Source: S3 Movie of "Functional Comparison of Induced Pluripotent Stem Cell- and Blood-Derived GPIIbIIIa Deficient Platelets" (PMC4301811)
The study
The authors make human induced pluripotent stem cells (hiPSCs) from a healthy donor and from a patient with Glanzmann thrombasthenia, a bleeding disorder affecting the fibrinogen receptor GPIIbIIIa. They differentiate them into megakaryocytes and platelets and compare these platelets with platelets from blood.

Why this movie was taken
It is one of the healthy control (CTR) recordings in a set of movies of control and patient cells on fibrinogen. Cells from the culture supernatant (days 24 to 30 of differentiation) were put in fibrinogen-coated wells with the platelet agonists ADP and thromboxane A2. The caption names a platelet and a megakaryocyte, but the frames carry no labels saying which object is which; the supernatant can also contain other cells and debris. Single panel, differential interference contrast (grey, no fluorescent marker), 40× objective. First image after 1 min, then one every minute; 10 frames. Scale bar 10 µm.

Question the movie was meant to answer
How do the shape and surface contact of control hiPSC-derived cells behave over time on fibrinogen with agonists present?

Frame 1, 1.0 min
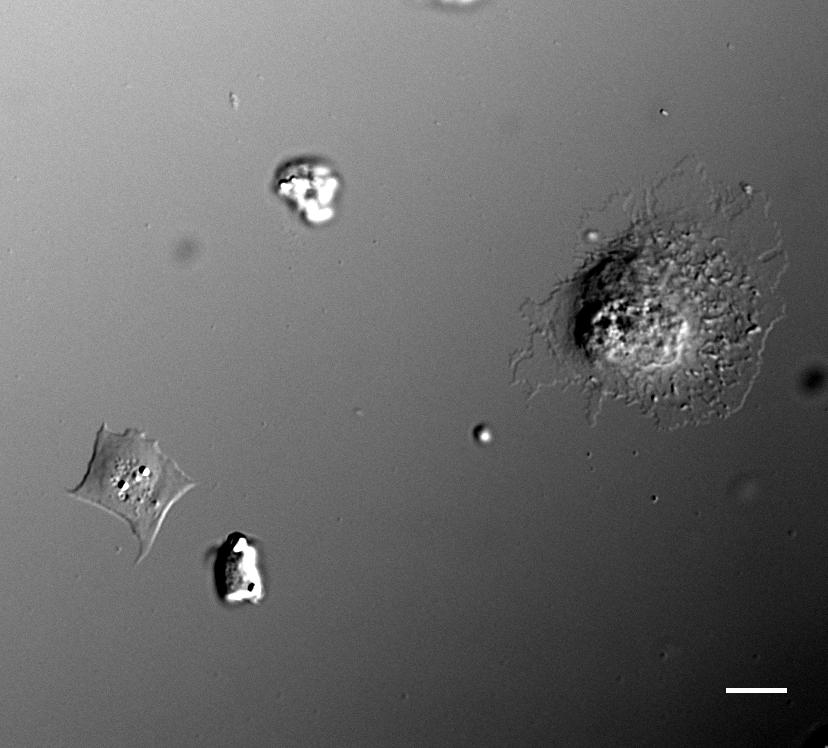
These control cells from the megakaryocyte culture are already gripping the fibrinogen at the first image, so the earliest attachment and spreading came before it. In platelets and mature megakaryocytes, ADP (through P2Y1 and P2Y12) and thromboxane A2 (through its TP receptor) signal inside-out to GPIIbIIIa, which then binds fibrinogen. The bound integrin signals back to actin, driving lamellipodia outward while myosin pulls on the adhesions. In human megakaryocytes, blocking this receptor almost abolishes adhesion and spreading on fibrinogen (PMC3335122). Whether patient cells lose as much is for comparison recordings to show; this one supplies a control example.

The largest cell, about 45 µm across, is probably the megakaryocyte: its thick, granular body sits within a very thin, ragged lamella, as expected if actin has pushed membrane out on nearly all sides. The flat cell of about 20 µm is the likeliest platelet, with granules gathered centrally. It covers about 200 µm², whereas spread blood platelets cover 10 to 60 µm² (PMC5882949), so a small nucleated cell or megakaryocyte fragment remains possible. Its concave edges between pointed corners suggest tension strung between firm adhesions. Two compact, refractile bodies of roughly 10 µm show little or no lamella; they could be unspread cells or dying ones. One image cannot show whether any edge is advancing, holding or retracting.

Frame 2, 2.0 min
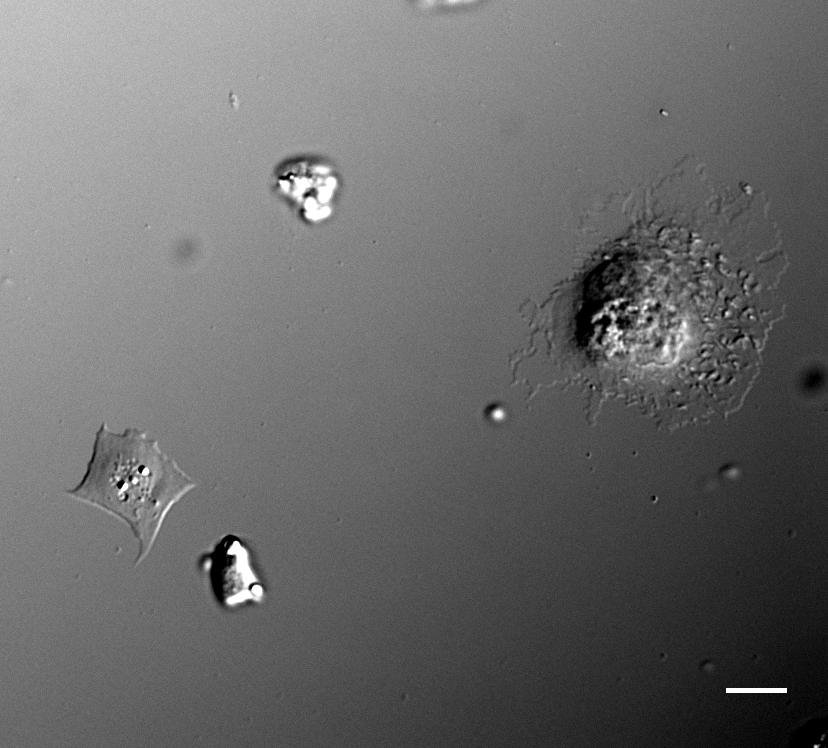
Over this minute the spread cells hold their ground on fibrinogen while the probable megakaryocyte rebuilds the relief around its thick body. Almost every fold and rounded profile in that zone is new, coarser than before, while the large granules in the body keep their pattern. Such fast turnover beside a steadier body fits dorsal ruffles or small blebs on the upper membrane, though shifting vacuoles cannot be excluded. Just below the body the surface smooths, losing about a quarter of its contrast; folds may be flattening there, and a small focus change could add to this. The ragged outer margin keeps nearly the same contour, so its adhesions are probably stable or its edge inactive.

The flat, possible platelet keeps its corners and concave edges, which fits tension held by firm anchors, while its central granules shift only slightly.

The compact cell beside it turns by about 15°, and rounded bulges on its flank and base stand out. Fainter traces of both were already present, so they probably turned into view rather than forming now.

A small free sphere moved about 4 µm, and another small body lying over the megakaryocyte's upper flank has gone, so neither was firmly bound.

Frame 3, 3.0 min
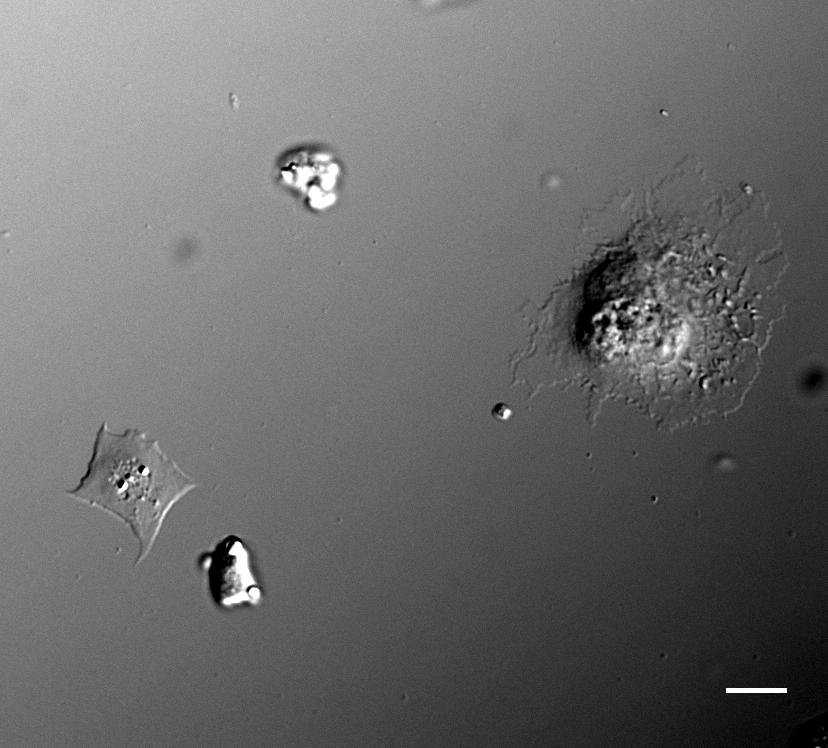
The probable megakaryocyte keeps renewing the folds around its thick body while its grip on fibrinogen holds. Many rounded profiles between the body and the outer lamella have given way to smaller, irregular ridges, with a few vesicle-like bodies left, yet the granules in the body stay recognisable. The earlier coarsening was therefore short-lived. Dorsal ruffles or blebs that form and collapse within a minute would explain it; vacuoles flattening or merging remain possible, and secretion cannot be judged. The ragged margin follows almost the same path.

The flat, possible platelet holds its corners and concave edges, so its adhesions still seem to balance its contractile tension. The compact cell near it keeps its bulges, which makes quickly recycling blebs less likely there.

The other compact cell shifts about 2 µm with little change of form while the spread cells stay put, so it is probably only loosely attached. The small sphere, about 3 µm wide, moves about 1 µm and comes into sharper focus near the lamella. It may be settling; it could be an unspread platelet or debris.

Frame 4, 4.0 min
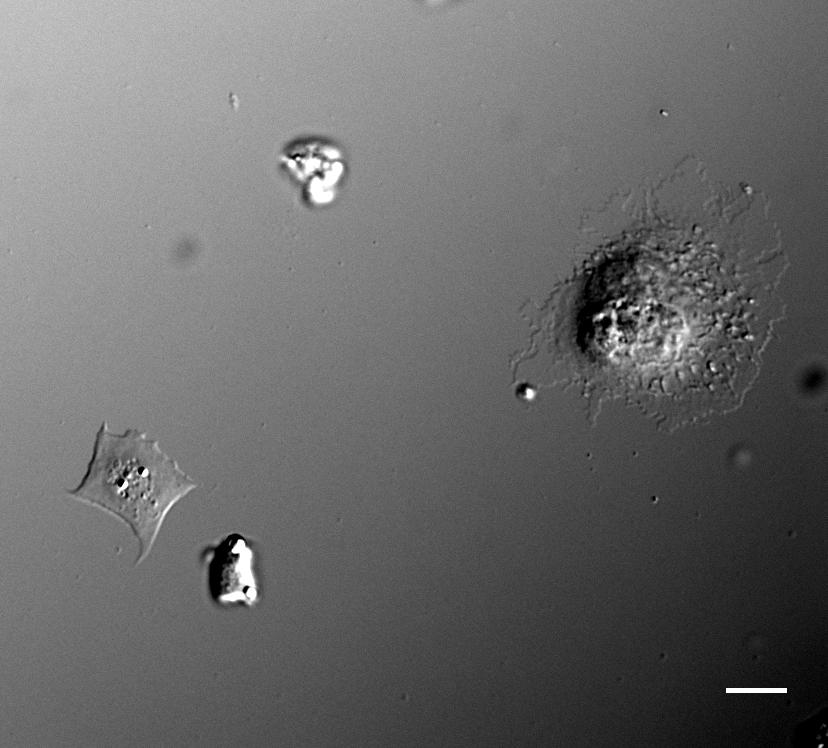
The probable megakaryocyte keeps its grip on fibrinogen while the folds around its thick body are replaced once more: small rounded profiles again crowd the zone in place of many irregular ridges. The body's own granules hold their arrangement, so the restless part is the surrounding surface rather than the whole interior. Ruffles or blebs turning over within each minute fit best. The ragged margin is nearly unchanged, except that a faint, fine projection now reaches about 1.5 µm beyond the edge at the outer flank, a possible local protrusion. This activity produces no net spreading.

The small sphere had not settled after all: it travels about 5 µm and now lies at a corner of the lamella. The lamella did not advance to meet it, so drift probably carried it there; contact or capture is unproven.

The upper compact cell shifts about 1 µm and its basal lobe stands out more, consistent with rolling on weak attachment or with blebbing. The other compact cell's flank bulge fades, probably through tilting, since the cell turns back by about 10°. The flat, possible platelet stays anchored and unchanged.

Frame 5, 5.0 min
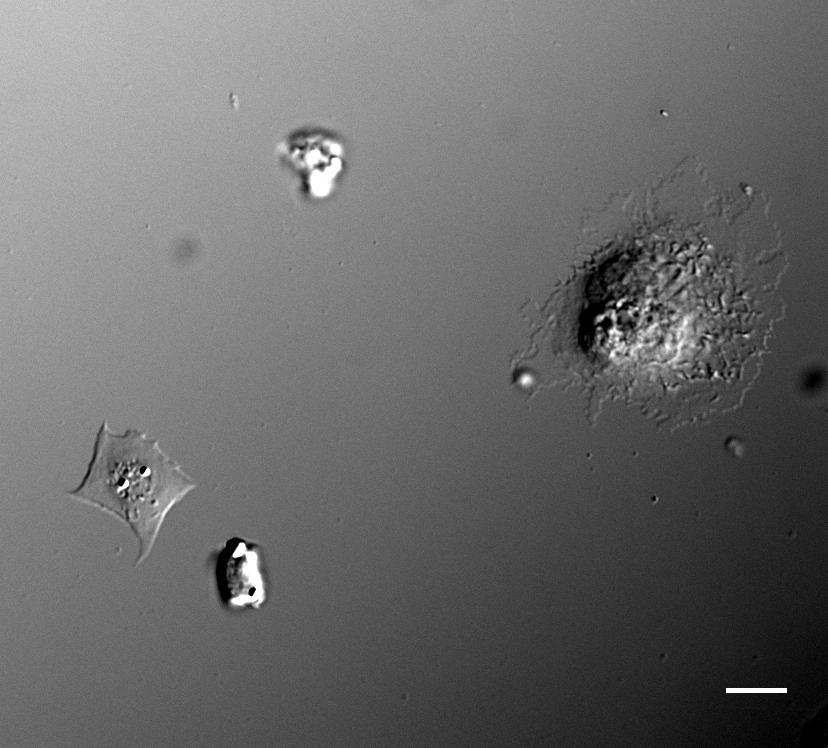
The probable megakaryocyte's edge becomes active at one place: at its outer flank, where the margin was a smooth line, short teeth now project about 1 µm onto the fibrinogen. They look like small ruffles or stubby filopodia, and are clearer than the faint projection seen there a minute ago. The rest of the ragged margin stays almost fixed, so there is still no net spreading. Around the thick body, short, worm-like ridges replace many rounded profiles. Since few folds survive a minute, one image a minute cannot show whether the two forms alternate or simply turn over at random. The thin margin and the flat cell stay sharp, so a large focus shift is unlikely.

The sphere moves about 2 µm along the lamella's corner and blurs, as if lifting away from the surface. This weakens the case for capture and favours a loose or absent attachment.

Both compact cells shift about 1 µm. The upper one's basal lobe is less distinct and the lower one's flank bulge fades further, so tilting explains these changes as well as bleb retraction does. The flat, possible platelet keeps its corners and concave edges, so its anchors still hold.

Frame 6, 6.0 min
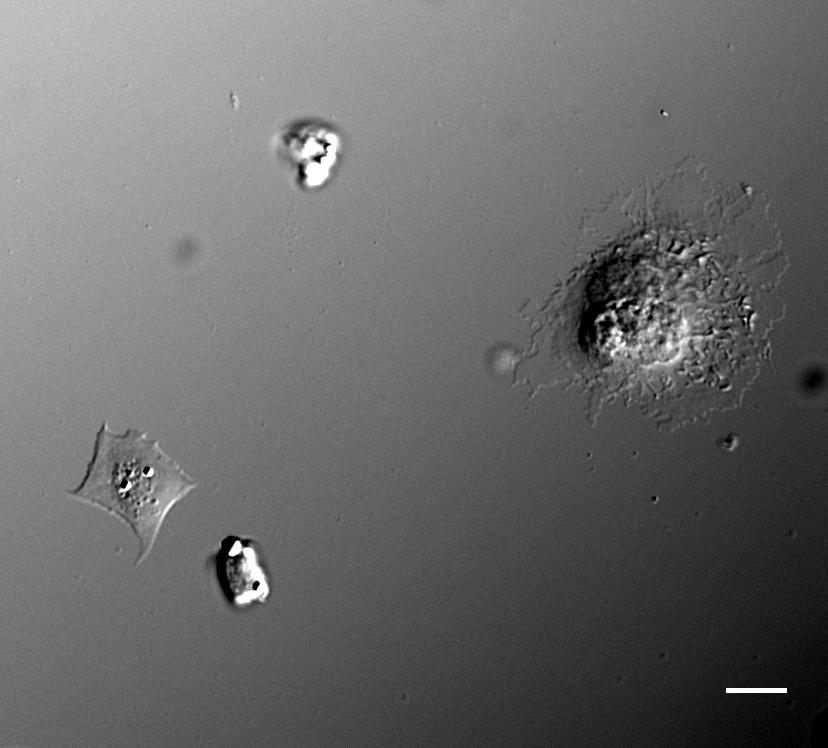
The probable megakaryocyte's active patch grows more pronounced at the outer flank: the teeth give way to a small looped fold that bulges about 1 µm beyond the former edge. A membrane ruffle or small bleb would look like this, and it shows that this margin can still move. At the nearby corner between the outer flank and the lower margin, the edge has instead slipped inward by about half a micrometre since the first image, a slow local retraction. Elsewhere the margin still holds. Around the thick body, many worm-like ridges have thinned out, leaving short folds and a few rounded profiles, and the body's lower edge stands out more clearly.

The small sphere was not held: it moves about 4 µm off its corner of the lamella and blurs strongly, so it has probably lifted into the medium. That corner keeps its outline, with no sign that membrane was pulled along, though a brief, weak contact cannot be excluded.

The flat, possible platelet keeps its anchors, while its two most prominent granules shift by about half a micrometre, suggesting its interior stays mobile under a fixed outline. The upper compact cell moves about 1.5 µm and the lower one tilts, both consistent with weak attachment.

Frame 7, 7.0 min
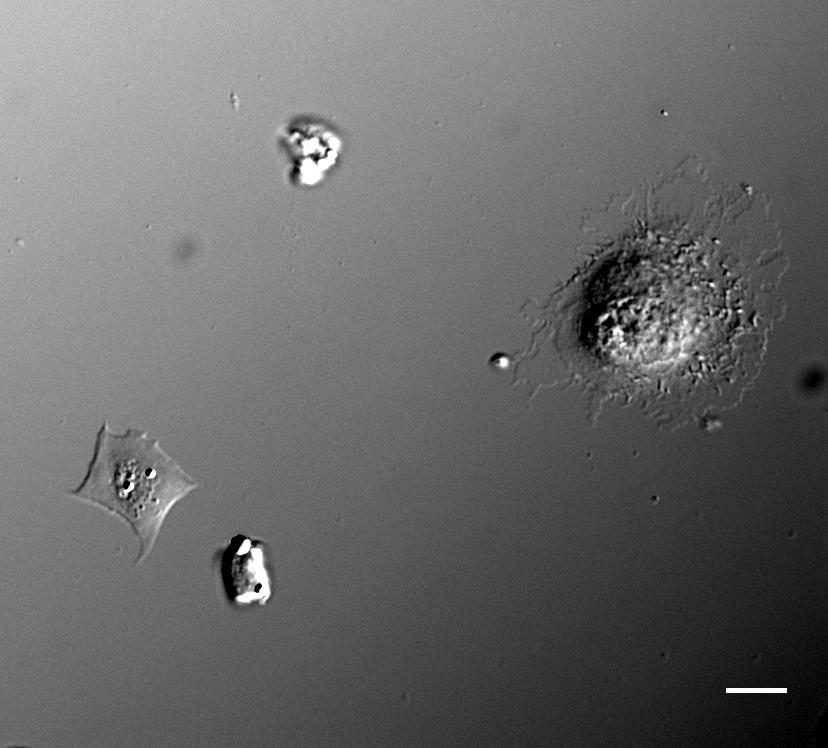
The probable megakaryocyte takes back its brief protrusion: the looped fold at the outer flank has gone and a smooth, continuous edge runs there again, with no ground gained. A ruffle that failed to form lasting adhesions would behave this way. At the lower corner the slow retraction continues, now about 0.8 µm from the first image, while the rest of the margin stays put. Around the thick body the folds are renewed again, and their relief becomes stronger and merges with the body, whose coarse granular area looks broader. Cytoplasm may be rising or the surface contracting; a small focus change could contribute, but the thin margin and flat cell remain sharp.

The small sphere moves less than 1 µm and sharpens beside the lamella's corner, so it may not have lifted far; it may be loosely tethered or settling. A second small body moves about 4 µm to the lower margin, probably by drift, with no visible lamellar advance.

The flat, possible platelet keeps its corners while its large granules shift by 0.2 to 0.4 µm. The lower compact cell tilts slightly more upright, still consistent with weak attachment.

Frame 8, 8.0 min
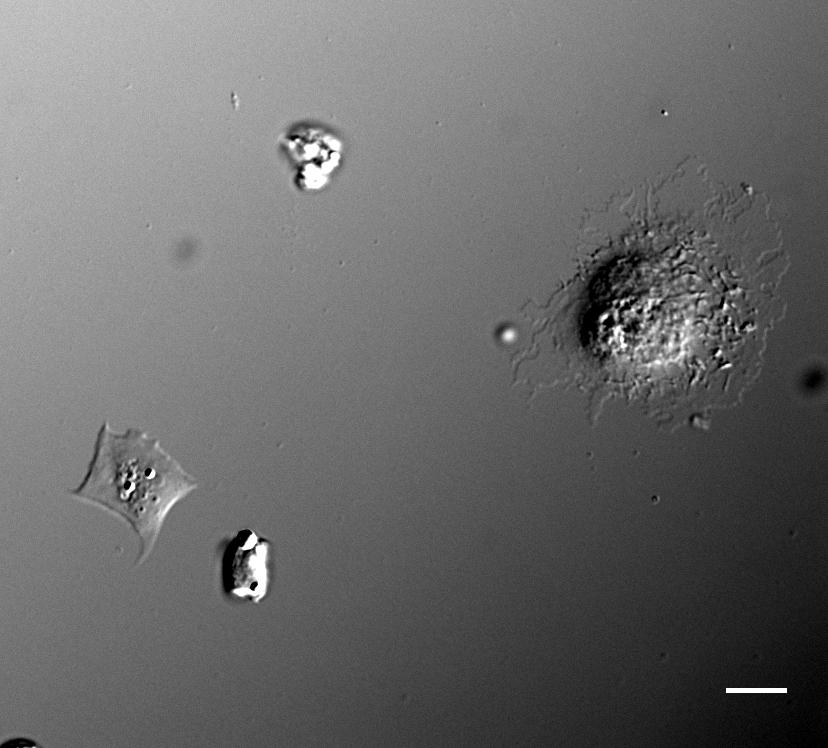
The probable megakaryocyte again renews the folds around its thick body without gaining ground on fibrinogen. Short, coarse ridges and rounded profiles cover the body and its outer flank, and their relief stays strong, so the broader appearance of the body persists. Ruffles or blebs driven by fluctuating actomyosin tension fit this rapid renewal, with a small focus change still possible. The margin keeps its path, including the outer flank where the brief protrusion collapsed; only the lower corner lies slightly further in, about 0.9 µm from its first position.

The small sphere moves a little over 4 µm along the lamella's side and blurs slightly, so it was not settling firmly. A loose tether is still possible, but free drift is simpler. The second small body shifts about 2.5 µm along the lower margin, so it is not fixed there either.

The flat, possible platelet keeps its corners and concave edges, and its granules barely move. Both compact cells shift about 1 µm; the upper one's basal lobe becomes distinct again, through tilting or renewed blebbing.

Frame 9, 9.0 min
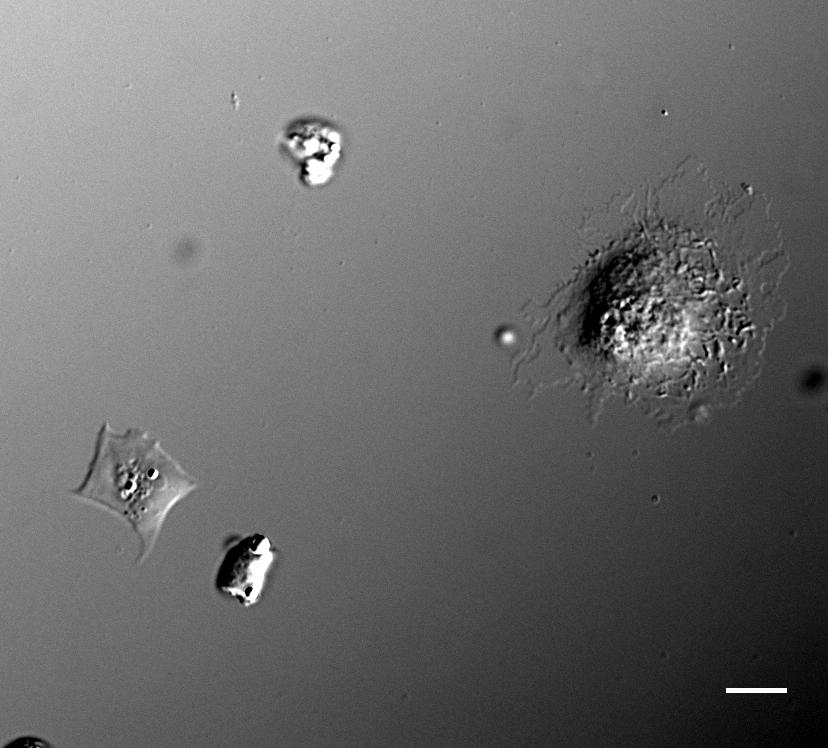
The lower compact cell pivots on the fibrinogen, the clearest sign yet that it lacks the broad, firm adhesions of its spread neighbours. It turns roughly 20°: its two most prominent inclusions move in opposite directions but keep nearly the same spacing, so the cell body turned as a unit more than it reshaped. A blurred, rounded profile now stands out on its upper flank, either a bleb or a higher part of the cell brought into view. Weak attachment could reflect poor integrin activation, dying or a different cell type; the frames cannot decide. The upper compact cell shifts only about 1 µm.

The probable megakaryocyte keeps most of its ragged margin while longer, looping ridges appear on its outer flank, continuing the rapid renewal of folds without net spreading. The second small body moves about 1.5 µm and now overlaps the lower lamella; the lamella did not reach out for it, so drift or settling is more likely than capture. The small sphere barely moves this time, so a loose tether remains possible.

The flat, possible platelet stays anchored, though one large granule shifts about half a micrometre and smaller ones regroup, so its interior remains mobile.

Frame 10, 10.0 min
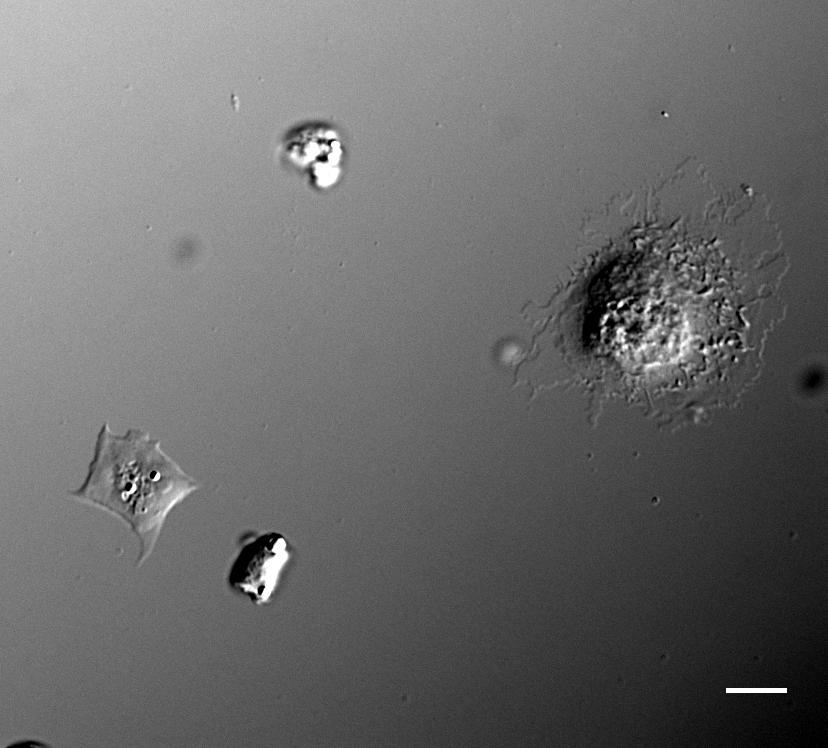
The lower compact cell now slides about 2.5 µm across the fibrinogen, away from the flat cell, while also turning slightly further. Its inclusions and the rounded profile on its upper flank travel with it, so the whole body is displaced and the profile is probably a persistent bulge, not a quick bleb. With no visible lamella to pull it, passive drift on weak attachment fits better than crawling. The upper compact cell's basal lobe shifts about 1 µm and looks rounder, through rolling or blebbing.

The probable megakaryocyte loses its looping ridges to shorter, grainier folds. Most of its margin has held for nine minutes, but the lower corner ends about 1 µm inside its first position, so the cell has lost a little ground there. The small sphere moves about 2.5 µm along the margin and blurs, favouring drift over a firm tether. The second small body moves less than 1 µm and still overlaps the lower lamella.

The flat, possible platelet keeps its corners as one large granule shifts about 0.4 µm. These two cells mainly maintain spreading already achieved; the frames cannot show whether agonists or GPIIbIIIa sustain it.

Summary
In megakaryocytes and platelets, ADP and thromboxane A2 can activate GPIIbIIIa; fibrinogen binding then drives actin-based spreading while myosin loads the adhesions. This movie does not show those signals, only cells after most spreading. At 1.0 min the probable megakaryocyte, about 45 µm across, already had a thin, ragged lamella, and the possible platelet (about 20 µm and 200 µm², against 10 to 60 µm² for spread blood platelets, PMC5882949) was already anchored at pointed corners. Both kept nearly the same outline to 10.0 min. Two local exceptions occurred on the megakaryocyte: a brief protrusion of about 1 µm at the outer flank, building from 4.0 to 6.0 min and gone by 7.0 min, and a slow inward slip of about 1 µm at the lower corner.

The folds around the megakaryocyte's thick body were replaced within each minute, while the body's granules rearranged slowly. Dorsal ruffles or blebs are the likeliest cause. The coarse relief broadened from 7.0 min, perhaps with a small focus change. The flat cell's large granules crept under its fixed outline.

Two compact cells never visibly spread. The upper drifted about 6 µm, mostly before 6.0 min; the lower rocked, then turned and slid at 9.0 to 10.0 min. Weak attachment fits both.

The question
The movie answers this partly. Two control cells keep a spread shape and a nearly constant contact outline on fibrinogen, as frames 1.0, 3.0, 6.0, 8.0 and 10.0 show, with only the small edge changes above. Two compact cells in the same field remain unspread and move, so the response is not uniform.

The movie misses attachment and the main spreading phase. Contrast from optical thickness gradients outlines the cells but does not measure adhesion beneath them. The flat cell resembles the roughly 25 µm, concave-edged cell captioned as a platelet in the study's S1 Movie, so it is probably the platelet meant here; neither movie shows whether such cells lack a nucleus. In the patient recording (S6 Movie), a large cell about 36 µm across is also spread on fibrinogen. Spreading alone therefore does not demonstrate GPIIbIIIa function, and this single control field cannot show that agonists or that receptor caused or maintained it.

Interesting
1. Most of the megakaryocyte's margin keeps even its small curls for nine minutes, whereas the large patient cell in S6 reshapes its edge folds over the same span. An arrested edge, or membrane left behind by retraction, fits the control cell, yet its outer flank could still ruffle briefly. The contrast is clear in these two cells, but one cell each cannot assign it to genotype. Faster imaging of labelled actin, with interference reflection microscopy of the contact, would test it.

2. The flat cell's two large granules move about 1.8 and 0.8 µm in the same general direction between 1.0 and 10.0 min, mostly after 5.0 min, while its corners move 0.3 µm or less. This could be slow cytoplasmic flow or transport. I am fairly sure of the movement and unsure of the mechanism. Granule tracking with a DNA stain, then myosin or microtubule inhibitors, would test it and show whether the cell is nucleated.

3. A small body drifts to the megakaryocyte's lower margin by 7.0 min, overlaps the lamella by 9.0 min and moves less than 1 µm in the last minute. A different particle at the upper margin stays fixed throughout. The first might be becoming held, though confidence is low. CD41 labelling, gentle flow and GPIIbIIIa blockade would distinguish platelet capture from resting debris.

